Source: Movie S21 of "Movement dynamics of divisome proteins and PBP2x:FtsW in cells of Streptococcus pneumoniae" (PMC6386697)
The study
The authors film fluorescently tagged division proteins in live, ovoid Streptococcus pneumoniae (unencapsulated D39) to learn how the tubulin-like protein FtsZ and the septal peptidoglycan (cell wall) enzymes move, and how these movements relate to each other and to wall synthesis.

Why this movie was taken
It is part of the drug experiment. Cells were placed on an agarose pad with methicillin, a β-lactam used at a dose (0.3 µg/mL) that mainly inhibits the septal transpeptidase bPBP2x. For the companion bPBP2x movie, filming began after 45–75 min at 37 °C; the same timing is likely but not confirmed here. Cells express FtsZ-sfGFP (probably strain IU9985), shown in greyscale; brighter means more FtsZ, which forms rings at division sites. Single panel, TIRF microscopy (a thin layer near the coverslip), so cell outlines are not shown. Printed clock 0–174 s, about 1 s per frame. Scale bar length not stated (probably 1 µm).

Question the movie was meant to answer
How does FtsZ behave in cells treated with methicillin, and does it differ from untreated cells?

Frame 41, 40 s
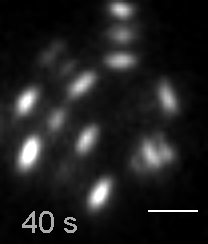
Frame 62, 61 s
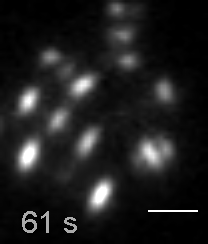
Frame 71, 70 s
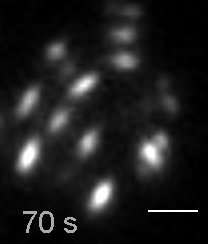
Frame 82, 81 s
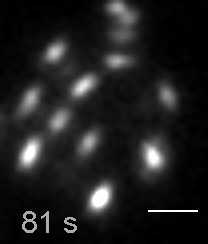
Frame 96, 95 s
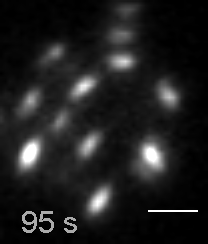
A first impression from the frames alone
An FtsZ patch appears between an old septum and its daughter ring, then joins the daughter ring. Seen: around 69-81 s one of the two patches at the outermost site lies off that ring's usual line, displaced toward the middle band by roughly 0.15 of a scale bar. The middle band is weaker in the same interval. By 84-89 s the patch has joined a single bright assembly at the normal ring position, and the middle band later recovers. Established: in pneumococcus, FtsZ filaments stream outward from septum to daughter equators, guided by MapZ. Inference: this may be a packet of filaments caught in transit. A tilted ring is the plain alternative given in the notes.

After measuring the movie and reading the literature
An FtsZ patch strays off its ring, then merges
In one place in one drug-treated pneumococcal movie, a patch of the division protein FtsZ sat about 0.15 micrometres off its ring, on the side of the neighbouring band, for about 18 seconds while brightening, and then merged into the ring; where it came from and why is untested.

What cannot be settled comes first. There is one event, no membrane or MapZ marker, and no second methicillin FtsZ movie. Origin, mechanism and drug effect are untested.

The pneumococcus carries FtsZ in rings at the old septum and at the daughters' future division sites. The source paper describes orderly nascent rings guided by MapZ, with streaming between sites in about 1% of wild-type cells. The first reader saw a patch between the middle band and the outermost ring, and suggested transit.

The patch is real. Two patches sit near the outermost ring line until about frame 63. From frames 64-66 the right one lies toward the middle band, averaging y 16.3 ± 1.4 px over frames 66-83, against 8-9 for the ring and 34-35 for the middle band, so about 0.15 µm off. It brightens, drifts inward at about 7 nm/s in projection, and fuses with the left patch into one bright assembly in frames 84-88. Other bands stay put. Resolved pairs are level in frames 19, 25 and 57-59, against a fixed tilt, but mild slopes appear in frames 2 and 44 and tilt was not measured throughout.

The septal origin is weaker. The middle band is not low in frames 70-82 (57th percentile). It falls about 16% in frames 79-82, which favours transfer, but equal values occur at frames 60-67 and 86-90, and the fall (about 8 units) is far below the top site's gain (about 38). The patch makes no outward journey for about 18 s. Frame 84 alone links it to the middle band. I favour a ring bundle that strayed or assembled off-plane and rejoined (about 50%), over streaming (about 25%) or a brief oblique arc or extra band (about 20%). Continuity across frames 63-66 is inferred.

The detector fired in frames 66-81 at this site: 1 of 4 ring groups in this movie. It gave no run of three frames in 21 groups of untreated FtsZ, EzrA and FtsA movies (6,005 cell-frames), with four isolated hits. Injected patches were recovered in only 34-54% of frames there, and hardly at all in some groups, so this bounds the frequency weakly. An untreated cell in Fig. 1A shows a skewed distribution that may be similar.

Fig. S27B probably plots this ring, as a one-line kymograph that cannot show the offset; in what I read, the excursion is not mentioned. Collision and pausing of filaments spread beside a forming ring are described in B. subtilis. What is left as new is one recorded excursion and return. Two-colour MapZ and FtsZ imaging of many three-ring cells, with and without drug, would test its cause.

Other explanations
1. Material streaming from septum to daughter ring, about 25%. For: patch in the gap, touching body at frame 84, middle-band fall of about 16% at frames 79-82, and known wild-type streaming of about 1%. Against: no outward travel for about 18 s, fall within the band's usual range and about five times too small for the gain. 
2. A brief oblique arc across the ring or an extra parallel band, about 20%. For: the left patch sits slightly above the ring line (y 6.5-7.4 in frames 80-84) while the right is at 17-18; mild slopes in the same sense are visible in frames 2 and 44. Against: the 16-frame run is unique at this site. Full tilt against time was not measured. 
3. A fixed tilted ring, under 5%. Against: resolved pairs are level in frames 19, 25 and 57-59. 
4. Drift, focus, overlap or display artefact, under 5%. Against: steady neighbouring bands. The site is near the upper image edge.

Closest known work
Nearest opened: PMC6386697 (source): rare wild-type streaming (about 1%) and EzrA streaming without MapZ. Same: division filaments between rings. Left as new: one patch seen off a ring and then rejoining it, in a strain not stated to lack MapZ. 
PMC8079713 (passages opened): B. subtilis nascent-ring filaments are spread over a wide band, and treadmilling filaments often collide, aggregate and pause. Same: slow patch, meeting, fusion. Differs: species and an assembling midcell ring. 
PMC8687745 (passages opened): pneumococcus; repeats the 1% figure and summarises S. mutans streaming (Li et al. 2018, not opened). No ring-to-gap-to-ring excursion in the passages read. 
PMC6917738: abstract only.

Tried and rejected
Middle-band dip as donor signal: not supported in frames 70-82; a small fall at frames 79-82 remains but is within the usual range. Fixed tilt: rejected on the resolved pairs, though mild slopes occur in frames 2 and 44. Drift: rejected. Flux conservation: not usable, clipping and component swapping. First detector pass gave 16 hits here, 2 isolated hits in another group of this movie and 1 in S1; the repeat with 60 s windows and injected patches gave 16 here, 0 in the other three groups of this movie, 3 isolated in S1 and 1 in S6. The ring groups were picked by hand, and some in this movie have wider gaps than the test cell. Not run: tilt over all frames, detector on S2, S10 and other movies; no calls remained.

